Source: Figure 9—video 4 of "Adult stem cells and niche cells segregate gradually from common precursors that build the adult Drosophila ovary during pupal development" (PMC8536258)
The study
The authors use fixed images, cell lineage tracing and live imaging of isolated pupal ovaries to ask where the somatic cells of the adult ovary come from. Each ovary holds several developing ovarioles. In each, a germarium contains germline cysts and intermingled somatic cells; posterior to it lie somatic cells called the extra-germarial crown and, further posterior, the basal stalk.

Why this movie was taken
To follow individual somatic cells around the time the first egg chamber forms. The ovary is from about 55 h after puparium formation. Green is in all cells, most likely from ubi-GFP (used in the companion movies; not restated for this one). Germline cyst nuclei are described as larger and paler than somatic nuclei. Single panel; clock in hours:minutes, 00:00 to 14:45. White, magenta and yellow arrowheads mark three tracked cells that start in the stalk, towards the upper right (posterior); a blue arrow marks another stalk cell. Scale and frame interval are not stated.

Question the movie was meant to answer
How do stalk cells behave over time, and where are they relative to the most posterior germline cyst?

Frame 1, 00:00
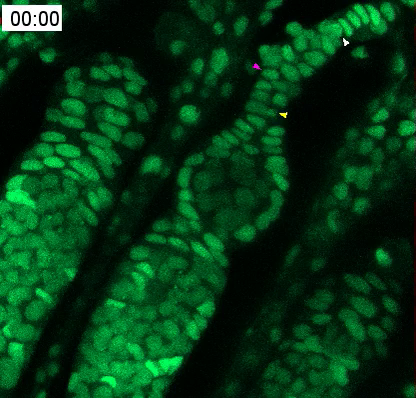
Each ovariole is assembling its first egg chamber: a germline cyst leaves the germarium and becomes wrapped by somatic cells that form the follicular epithelium. In adult ovaries, follicle cells come from stem cells in the germarium, and short stalks separate successive chambers. In the pupa the source is less obvious, because somatic cells already lie posterior to the germline as the extra-germarial crown and basal stalk. The tracking asks whether stalk cells stay put as a stalk, or change position relative to the most posterior cyst and perhaps join its covering. The reporter, probably ubi-GFP, marks all cells, so nuclear size and brightness separate the lineages.

In the central ovariole, the leading cyst has already moved out of the crowded germarium. Its large, pale germline nuclei sit inside a nearly complete single layer of smaller, brighter somatic nuclei, and flattened somatic cells lie between it and the germarium. Posteriorly, this layer is continuous with the stalk, where nuclei lie several abreast near the middle and stack like coins further out. All three tracked cells start in the stalk, beyond the cyst: yellow nearest, magenta next, white farthest. The neighbouring ovariole seems less advanced, with a broad somatic cap over germline that has not budded.

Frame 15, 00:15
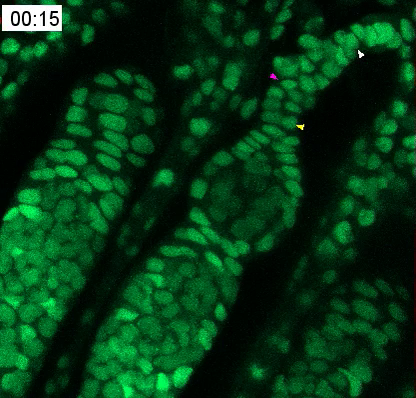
The stalk has not measurably rearranged in these 15 minutes. The three tracked cells and the leading cyst move together, by about the same amount as the neighbouring ovarioles, so the whole ovary has drifted and no cell has migrated. Yellow, magenta and white keep their order and remain posterior to the cyst, with stalk nuclei still between yellow and the germline. Any movement of stalk cells relative to the cyst must therefore be slow, probably taking hours.

At the anterior side of the cyst, elongated somatic nuclei now form a more continuous band between it and the germarium. In adult germaria, somatic cells intercalate here to separate a budding chamber. Because the nuclei in focus have also changed within the germaria, however, a shift in focal plane probably exposed cells that were already there. The band shows that somatic cells separate the cyst from younger germline, but not that they moved in during this interval.

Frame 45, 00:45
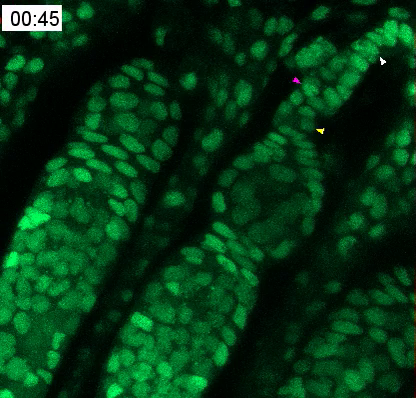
Stalk cells still keep their places relative to the leading cyst. Yellow, magenta and white remain in order, posterior to the germline, and most of their displacement is shared by the cyst and neighbouring ovarioles, so it is again drift of the ovary. No tracked cell has joined the cyst's somatic layer, which supports rearrangement over hours.

Stalk cells may still be proliferating. Beside the yellow-marked cell, at 00:30, a pale, rounded area wider than a normal stalk nucleus interrupted the stack; by 00:45 dimmer nuclei occupy that region. A cell entering mitosis would round up and release nuclear GFP into its cytoplasm, then concentrate it again in daughter nuclei. I saw no metaphase figure or separating pair, and the focal plane changed, so division is only a possibility.

Inside the cyst, the germline nuclei looked more distinct at 00:30 and less so now, which reflects the optical section rather than growth. Somatic cells still separate this cyst from the germarium.

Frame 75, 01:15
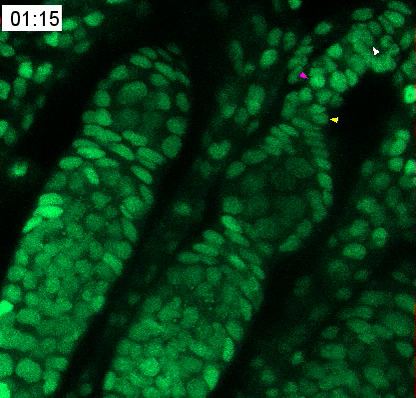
The outer stalk has become shorter and broader, the first change in this movie that shared drift does not explain. The cyst and neighbouring ovariole shifted together, but the white-marked cell moved the other way along the ovary, closing on both yellow and magenta. Around it, nuclei that were stacked in a narrow column now lie several abreast. Stalk cells intercalating sideways could produce this, but most of the change came after 01:00, faster than the earlier pace. Buckling or contraction of the tissue, or a changed optical section, is therefore at least as likely.

Yellow has not come closer to the germline: flattened nuclei still lie between them, and no tracked cell has joined the cyst's covering.

My opening description of the neighbouring ovariole may need correcting: large, pale nuclei inside its terminal cap, ringed by smaller somatic nuclei and separated from the germarium by flattened ones, suggest that it too holds a cyst there.

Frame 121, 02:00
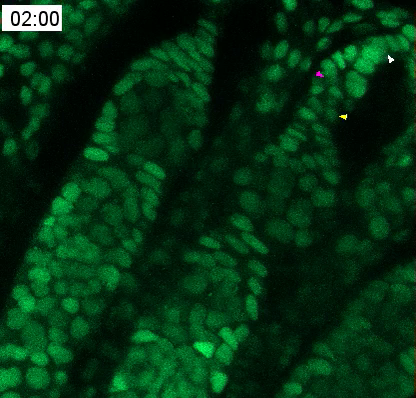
The stalk cells still hold their order and remain posterior to the leading cyst, so the wait for any of them to join its covering continues. The spacing among yellow, magenta and white changes little, and they shift roughly with the band of flattened somatic cells at the cyst's anterior border. Stalk nuclei still separate yellow from the germline.

The outer stalk's broadening did not last. By 01:30 flattened nuclei near white again lay side by side in a narrow column, so the breadth at 01:15 was probably brief buckling or a change of section rather than lasting intercalation.

The neighbouring ovariole now clearly holds a posterior cyst: pale germline nuclei sit inside a somatic layer that tapers into stacked nuclei, continuous with its stalk. A younger cyst appears to lie just anterior. This confirms my correction at 01:15, but a new focal plane revealed it, not rapid maturation. The central cyst is now cut nearer its surface, so the rounder nuclei across it do not show a breakdown of its epithelium.

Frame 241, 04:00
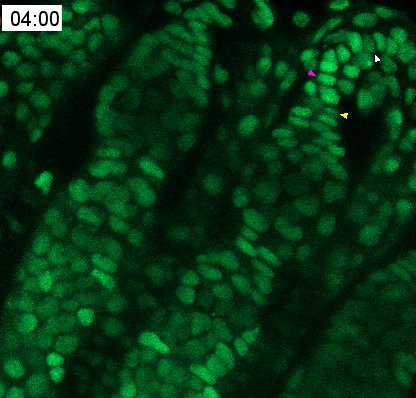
Some stalk cells are probably dividing while the stalk keeps its place behind the cyst. Between yellow and white, a large, bright, round nucleus present from about 02:00 gave way by 02:30 to a swollen, diffuse cell, the one by the blue arrow, and later to smaller nuclei. Beside magenta, a pale, enlarged cell appeared at 03:00–03:15, where a second blue arrow points, followed by a cluster of compact, brighter nuclei at 03:30. GFP spreading through a rounded mitotic cell and then returning to daughter nuclei would explain both. In a companion movie from the same study, a cell labelled as mitotic likewise fades to a diffuse patch for about half an hour and then regains a nucleus. This strengthens the possibility raised at 00:45, but I still cannot resolve a separating pair here, so focal shifts remain an alternative.

Yellow, magenta and white have not joined the cyst's covering. Several flattened nuclei still separate yellow from the germline, stacked in a wedge that fans out over the cyst's posterior. White has moved modestly closer to the other two, suggesting slow shortening of the outer stalk or more bending.

In the neighbouring ovariole, elongated somatic nuclei now cross between its cyst and younger germline, but the changed section may simply expose them.

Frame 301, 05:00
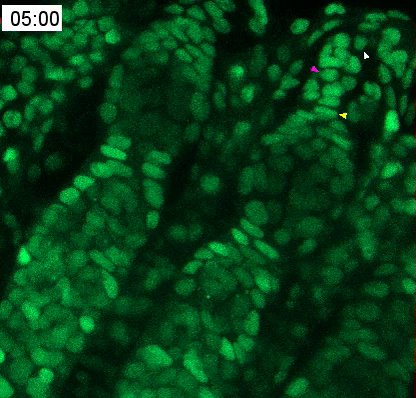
The stalk cells nearest the cyst now look more like the start of its posterior covering, and yellow sits at the boundary. At 04:00 several stacked nuclei lay between yellow and the germline. By 05:00 yellow lies at the peak of an arch, with flattened somatic nuclei fanning down both sides of the pale germline and fewer directly between. Such an arch would form if the cyst pressed into the stalk while stalk cells slid sideways around it. Most of the change came between 04:30 and 04:45, however, when the neighbouring ovarioles also changed focal plane, so a more central section may explain much of it. Yellow has not clearly joined the epithelium.

Magenta and yellow keep their spacing, whereas white draws closer to magenta, consistent with slow shortening or bending of the outer stalk.

The next cyst in the central germarium now appears as pale germline beneath an arch of somatic nuclei. It was partly visible by 04:30, so focus, rather than new encapsulation, probably explains its clarity.

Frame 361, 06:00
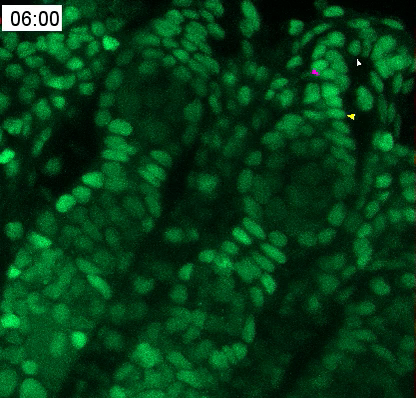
The yellow-marked cell stays at the boundary between the stalk and the cyst's covering, but now looks more like part of the covering. At 05:00 it sat at the peak of the arch. At 06:00 it heads a file of flattened nuclei running down one flank of the cyst, as expected if stalk cells slide sideways around the germline. However, its shift toward that flank came almost entirely after 05:45, when the optical section also changed, and it is hardly closer to the cyst's anterior end, so I would not yet call it a follicle cell.

White drew closer to magenta until about 05:30 and then stopped, so the outer stalk's shortening or bending is intermittent.

Anterior to this cyst, flattened somatic nuclei lie several rows deep. They could be an early interfollicular stalk, or a secondary extra-germarial crown: in related work on pupal ovaries, some somatic cells collect anterior to the first egg chamber and later cover the second (PMC13291918). In the neighbouring ovariole, similar nuclei line both sides of the constriction but leave a narrow gap, so my 04:00 description of them crossing it was probably too strong.

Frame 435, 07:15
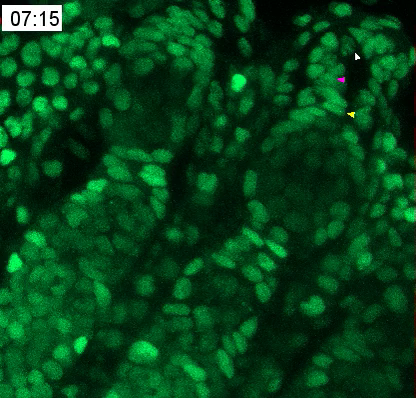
The posterior stalk is still feeding into the cyst's covering, if at all, only slowly. The yellow-marked cell remains where the stalk meets the arch of somatic nuclei over the germline, heading the file along one flank, but it has not slid further down that flank, so 06:00's shift is not yet sustained migration. The nuclei around it now lie more obliquely, forming a flattened cap continuous with the arch, perhaps as stalk cells spread over the growing cyst; the section changed enough around 06:45, when yellow's marker was absent, to account for some of this. Magenta remains in the stalk at most slightly closer to yellow, its arrowhead having merely switched sides, and white stays posterior to both.

In the neighbouring ovariole, elongated somatic nuclei now span the constriction I described as open at 06:00. The row filled in progressively from about 06:45, consistent with cells intercalating between cysts as a stalk forms, although a drifting focal plane could also reveal such a bridge.

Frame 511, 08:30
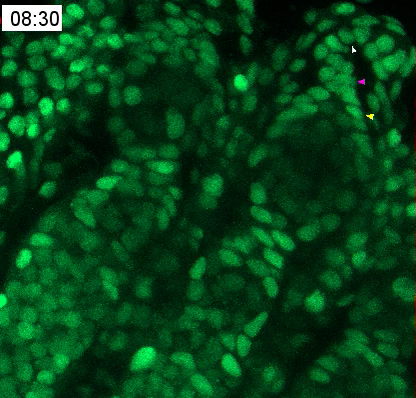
The stalk cells next to the cyst now appear to be passing into its covering, as expected if stalk cells can become follicle cells. At 07:15 yellow sat where the stalk meets the arch over the germline. By 08:30 it lies on the cyst's shoulder, in a steep file of flattened nuclei that runs from the stalk down one flank. Yellow shifted toward that flank mostly from 07:45 onward, and farther than the nuclei on the cyst's opposite side. Magenta followed at nearly constant spacing, so the cells may be sliding as a chain, although bending of the stalk could carry both along. White stayed behind, and its gap from magenta widened slightly, reversing some of the earlier shortening. Yellow has advanced little toward the cyst's anterior end, so its incorporation is probable, not settled.

In the neighbouring ovariole, flattened somatic nuclei still span the constriction, now in several rows. Their persistence through successive sections favours a real bridge over a focal accident. It may be an early interfollicular stalk or the secondary crown of somatic cells that will cover the next cyst; position alone cannot tell these apart.

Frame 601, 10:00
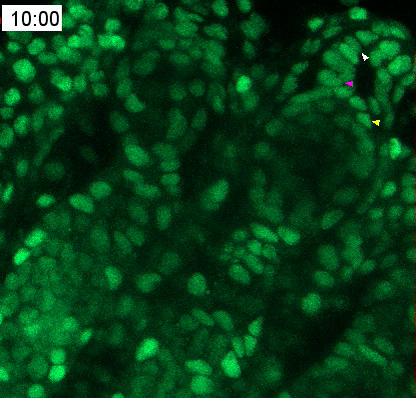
Stalk cells are now spreading onto the posterior cyst at different speeds, which supports their joining its covering. Yellow has moved slightly further down the flank, mostly after 09:15, and sits within the thin layer of nuclei over the germline. Magenta shifted the other way, toward the peak of the arch, by about 09:15–09:30. It now lies almost directly over the cyst, at the boundary yellow occupied at 05:00. Their gap has widened, with nuclei visible between them. I therefore revise the 08:30 suggestion that they slide as a chain at constant spacing: bending of the stalk as one piece cannot alone explain cells separating. White remains in the stalk at its former distance from magenta.

Around 09:00–09:15, a central section shows the cyst inside a nearly complete single epithelial layer. Flattened nuclei anterior to it are stacked in rows, either a forming interfollicular stalk or somatic cells gathering to cover the next cyst. Its looser outline at 10:00 reflects a changed section, not loss of epithelium.

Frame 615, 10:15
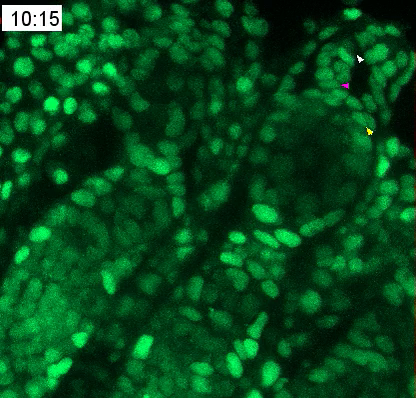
The stalk cells and the posterior cyst's covering have not measurably rearranged in these 15 minutes. White and magenta shifted together, by about as much as nearby stalk nuclei, and their spacing is unchanged. Yellow's arrowhead has dropped further along the flank, but it has also turned and now points from the other side of the nucleus, so the cell itself has barely advanced. Yellow remains on the cyst's shoulder and magenta near the peak of the arch. This pause fits slow entry into the covering over hours.

A more central section again shows the pale germline under a smooth dome of somatic nuclei, with elongated nuclei along its anterior edge. This supports my 10:00 reading that the epithelium was intact. Beside this ovariole, another arch of somatic nuclei over pale germline looks clearer, and bright, compact nuclei appear in the space between ovarioles. Since both changed together, focus is the likeliest cause, not new encapsulation or division.

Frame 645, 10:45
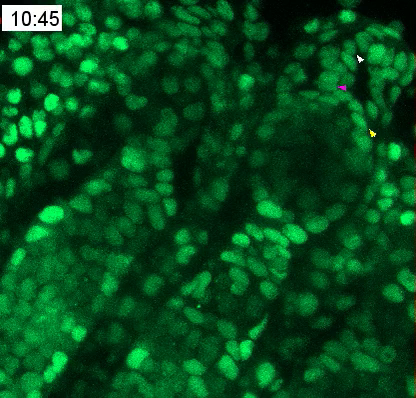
The stalk cells over the posterior cyst hold their positions, so the slow stage noted at 10:15 continues. White stays in the stalk, while magenta and yellow shift only by about the width of their arrowheads, too little to count as migration. Yellow now clearly lies in a thin, curved file of elongated nuclei following the cyst's flank, continuous with flattened nuclei under the stalk. This file was already visible at 10:30, and its persistence strengthens the case that yellow is part of the covering. Magenta remains in the stalk, just above that flattened layer, so it is beside the covering rather than clearly within it.

The nucleus beside magenta looks larger and rounder at 10:45. A cell preparing to divide could look like this, but so could overlapping nuclei or a changed section, and no division figure is visible.

Anterior to the cyst, the stacked flattened somatic nuclei were less evident at 10:30 and clear again now, so focus explains that fluctuation, not rapid assembly of an interfollicular stalk.

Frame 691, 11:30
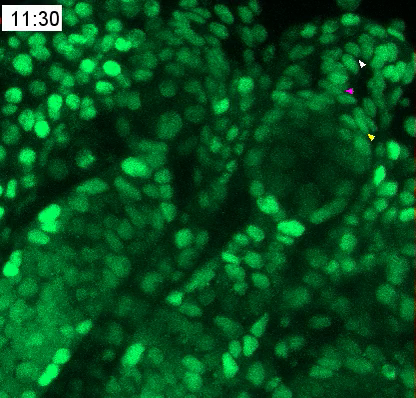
The stalk cells are still settling onto the posterior cyst slowly, with no new entry into its covering. Yellow stays on the cyst's shoulder and white stays in the stalk. Magenta edges toward yellow's flank, with flattened nuclei still beneath it, so it remains at the boundary. The large, round nucleus beside magenta gives way to smaller ones by 11:30. Division could do this, but I see no separating pair and the section changed.

Just above yellow, the thin file I described at 10:45 now looks two or three nuclei wide. Stalk cells may be crowding there as they enter the covering, but the widening appears mainly after 11:15, with a new focal plane, so it is not evidence of an influx. Large, pale germline nuclei are again visible inside the rounded cyst.

Along the cyst's anterior edge, a long, flattened nuclear profile appears by 11:00 and persists, consistent with somatic cells lying flat against the germline, although neighbouring nuclei could be overlapping. Fewer stacked nuclei are in focus farther anterior, too uncertain to call narrowing of the interfollicular stalk.

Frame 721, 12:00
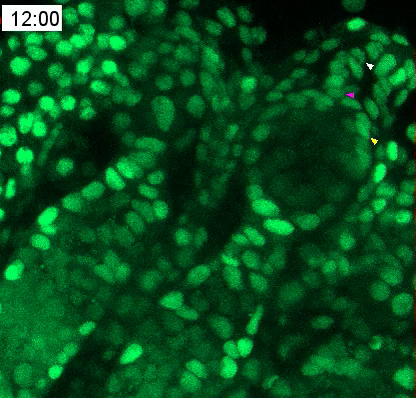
The stalk and the flank of the posterior cyst's covering move slightly toward the germarium together. White, magenta and yellow shift in the same general direction as their neighbours, by about half a nuclear width, whereas the bright nuclei on the cyst's anterior edge do not follow in parallel. The tracked cells are therefore carried with the tissue around them, and no cell newly enters the covering. Yellow stays on the cyst's shoulder, magenta beside the flattened nuclei at the boundary, and white in the stalk. The stalk may be pressing gently against the cyst, although a tilt of the section could look similar.

Around yellow, the nuclei that looked two or three deep at 11:30 now form nearly a single file, with elongated nuclei lying against the germline. This strengthens the case that yellow is part of the covering. The change was under way by 11:45, when the section also changed, so the crowding at 11:30 was probably overlap rather than cells queuing to enter.

The long nuclear profile on the cyst's anterior edge, still present at 11:45, has given way to a shorter nucleus. I therefore withdraw it as evidence of one greatly stretched cell. Bright flattened nuclei still separate this cyst from younger germline.

In an adjacent ovariole, somatic nuclei line up more clearly in a row, probably because of focus.

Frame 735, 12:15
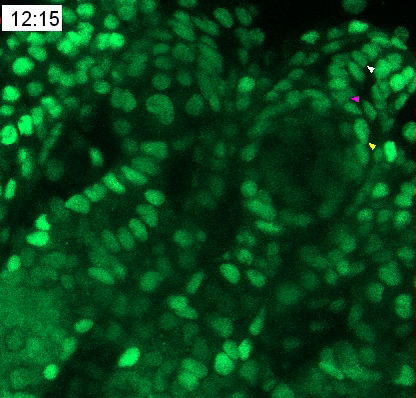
The stalk and the flank of the posterior cyst's covering keep edging toward the germarium, continuing the movement seen at 12:00. Yellow, magenta and the nuclei around them shift together by less than half a nuclear width and white by a little less, while the cyst's anterior edge again shifts only sideways. This is tissue settling against the cyst rather than cells sliding past their neighbours, so any further incorporation is slow. Yellow still lies against an elongated nucleus in the thin file along the cyst's shoulder. That file persists through another section, which supports its being a real single layer. Magenta stays at the boundary between this layer and the stalk.

The nuclei along the cyst's anterior edge are dimmer and appear sparser, but a change across the whole field points to focus rather than loss of the somatic barrier.

In the adjacent ovariole, somatic nuclei now form two evenly spaced files with a nucleus-poor strip between them. These are probably opposite sides of its somatic layer cut more cleanly, rather than an epithelium organising in 15 minutes. A compact nucleus between ovarioles appears as a rounder one nearby fades, but this gives no evidence of migration or division.

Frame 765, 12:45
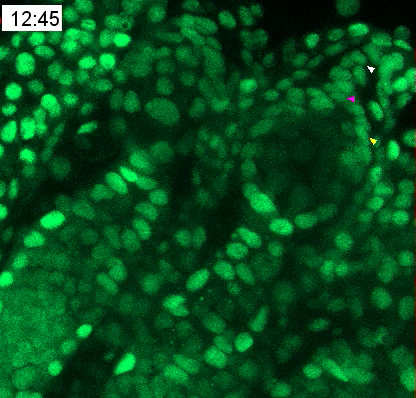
The posterior cyst is enclosed by a nearly continuous single layer of somatic cells, while the tracked stalk cells barely move. At 12:30 a more central section shows this layer circling the pale germline, and at 12:45 bright nuclei still line its anterior edge. This supports focus, not barrier loss, as the cause of the sparse edge at 12:15. Yellow lies beside the thin file on the cyst's shoulder, which again runs up to the boundary where magenta sits. This favours yellow being within the covering and magenta at its margin. White remains in the stalk. Their shifts, about an arrowhead's width at most, show no further entry.

In the adjacent ovariole, nuclei now join the two somatic files at one end, forming an arch. This fits opposite sides of one layer, as I suggested, although the new section probably exposed the join. The compact nucleus between ovarioles vanished by 12:30, and an elongated one appeared elsewhere by 12:45; without a continuous path, I cannot call this migration.

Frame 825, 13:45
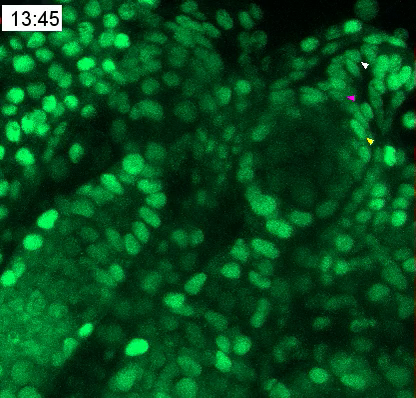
The covering of the posterior cyst keeps its shape, and the stalk cells nearest it now resolve more clearly as part of that layer. From 13:15, the blurred file between magenta and yellow separates into distinct elongated nuclei lying along the germline. Sharper focus probably contributes, but the file's persistence through this hour strengthens yellow's place in the epithelium. Yellow and magenta only jitter around their positions, with magenta still at the margin. White shifts slightly within the stalk, so no further entry is evident.

In the adjacent ovariole, a thin, bright nucleus wedged at the arch's apex disappears by 13:30, while a large, round nucleus beside it becomes prominent and remains so. A follicle cell preparing to divide could round up this way, but a changed section could too, and I see no mitotic figure.

Between these ovarioles, a nucleus repeatedly vanishes and appears in a new place. A motile cell, perhaps from the forming sheath, could explain this, but so could different cells crossing the focal plane.

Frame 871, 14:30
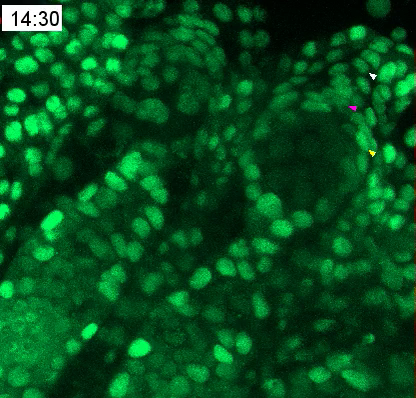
The stalk and the posterior cyst's covering shift together toward the germarium, while the cyst's anterior nuclei and the adjacent ovarioles barely move, so ovary drift does not explain it. White moves gradually from 14:00, magenta mainly after 14:00 and yellow mostly after 14:15. The flattened nuclei capping the germline shift by a similar amount, so the tracked cells are carried along with their surroundings rather than sliding past them. The stalk may be settling against the cyst and slightly flattening it, perhaps through contraction, although a tilted or deeper section could also shorten the cyst's profile. Yellow remains in the thin layer along the flank and magenta at its margin. White stays in the stalk, so the three cells still occupy different positions.

At the apex of the adjacent ovariole, the large, round nucleus shrinks by 14:15 and becomes an irregular cluster by 14:30. No chromosomes or separating daughters resolve, so overlapping nuclei now seem likelier than the preparation for division I suggested at 13:45.

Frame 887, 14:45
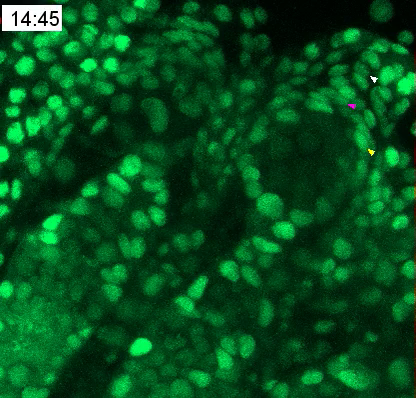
The stalk cells and the posterior cyst's covering hold the positions they reached at 14:30. Yellow barely moves, while white and magenta shift by less than an arrowhead's width, so the movement toward the germarium has paused without being reversed. Together with the similar step between 11:30 and 12:15, it has brought the stalk and the flank of the covering about one nucleus closer to the germarium, while the cyst's anterior edge stayed nearly in place. The blurred mass near magenta now resolves into separate flattened nuclei arching over the pale germline and continuing along the flank toward yellow. Focus probably sharpened them, but the arch supports a continuous somatic covering.

Across the movie, all three cells have come closer to the germline in order. Measured from the cyst's centre, yellow goes from about 1.7 cyst radii to about 1, magenta from 2.5 to just over 1, and white from nearly 4 to under 2. Yellow ends probably in the epithelium, magenta at its margin and white still in the stalk. This favours slow, piecemeal recruitment of the stalk cells nearest the cyst, although one optical section cannot settle yellow's final fate.

At the adjacent ovariole's apex, the cluster gives way to one round nucleus, supporting overlap rather than division. Along the germarium's edge, a rounded nucleus gives way to a longer one abutting its neighbour; cell movement or the new section could explain this.

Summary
A pupal ovariole makes its first egg chamber when a germline cyst leaves the germarium and is enclosed by somatic cells. In adults, follicle cells come from germarial stem cells. Here, some stalk cells posterior to the cyst appear to be added to its covering. At 00:00 the cyst has already budded, and yellow, magenta and white lie in order in the stalk behind it. Up to about 04:00 the ovary drifts, the outer stalk bends or shortens, and the cells keep their order. By 05:00 yellow sits at the peak of an arch of somatic nuclei over the germline. Between 07:45 and 10:00 it shifts down the cyst's flank, and magenta moves to the boundary yellow had occupied. Thereafter change is slow but not absent: in two steps (about 11:30–12:15 and 13:45–14:30) the stalk and flank of the covering move about one nucleus toward the germarium while the cyst's anterior edge stays nearly in place. At 14:45 yellow lies beside the germline in a thin layer, magenta is at that layer's margin and white remains in the stalk. Whether the cyst pushes into the stalk or stalk cells crawl over it is unresolved here. Related work describes both: the cyst moves into the crown and stalk as their cells move anteriorly along it to form a monolayer (PMC13291918).

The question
The movie answers the question partly. Stalk cells come closer to the most posterior cyst, relative to the germline, and those nearest it come to lie against it. At 00:00 all three tracked cells are posterior to the cyst, with stalk nuclei between yellow and the germline. Measured from the cyst's centre, yellow goes from about 1.7 cyst radii to about 1 by 10:30, magenta from 2.5 to about 1.1 by 12:30, and white from nearly 4 to under 2 by the end. The cyst's profile also widens by roughly a quarter, partly perhaps through a changed section, but the absolute distances shrink too. By 12:00 and 14:45 yellow lies alongside the germline, within an apparently single layer, while white is still in the stalk. Follicle cell identity is inferred from position and shape alone, in one optical section without a fate marker, so only yellow's incorporation is probable. Lineage tracing elsewhere agrees: most crown and stalk cells of mid-pupal ovaries become follicle cells, or adult basal stalk cells, on the first egg chamber (PMC13291918).

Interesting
1. The distance between the white and magenta cells falls to about half by 06:00 and changes little overall afterwards, while magenta and yellow stay roughly as far apart. The arrowheads exaggerate the fall, because magenta's switches sides of the stalk at 06:15. The outer stalk may shorten by intercalation or contraction, feeding cells forward. Low to moderate confidence, because bending out of plane could mimic it. Test with three-dimensional tracking and a membrane marker, then inhibit myosin.

2. Swollen, diffuse stalk cells by the first blue arrow (about 02:30, after a large round nucleus from 02:00) and by a second blue arrow beside magenta (03:00–03:15) were followed by smaller nuclei. A cell labelled mitotic in a companion movie passes through the same diffuse state. Dividing stalk cells could supply the covering without depleting the stalk. Moderate confidence, since no separating daughters resolved. Test with histone-RFP imaging or phospho-histone H3 staining.

3. In the neighbouring ovariole, flattened somatic nuclei filled the constriction between cysts from about 06:45 and persisted to 08:30. This may be an interfollicular stalk or a secondary extra-germarial crown. Its source is open: a tracked cell in a companion movie starts posterior to the cyst and ends in the secondary crown, so these cells need not come from the germarium side. Moderate confidence in the bridge, low in its identity, because focus drifted. Test by photoconverting cells on each side of the cyst and staining later for stalk and follicle markers.

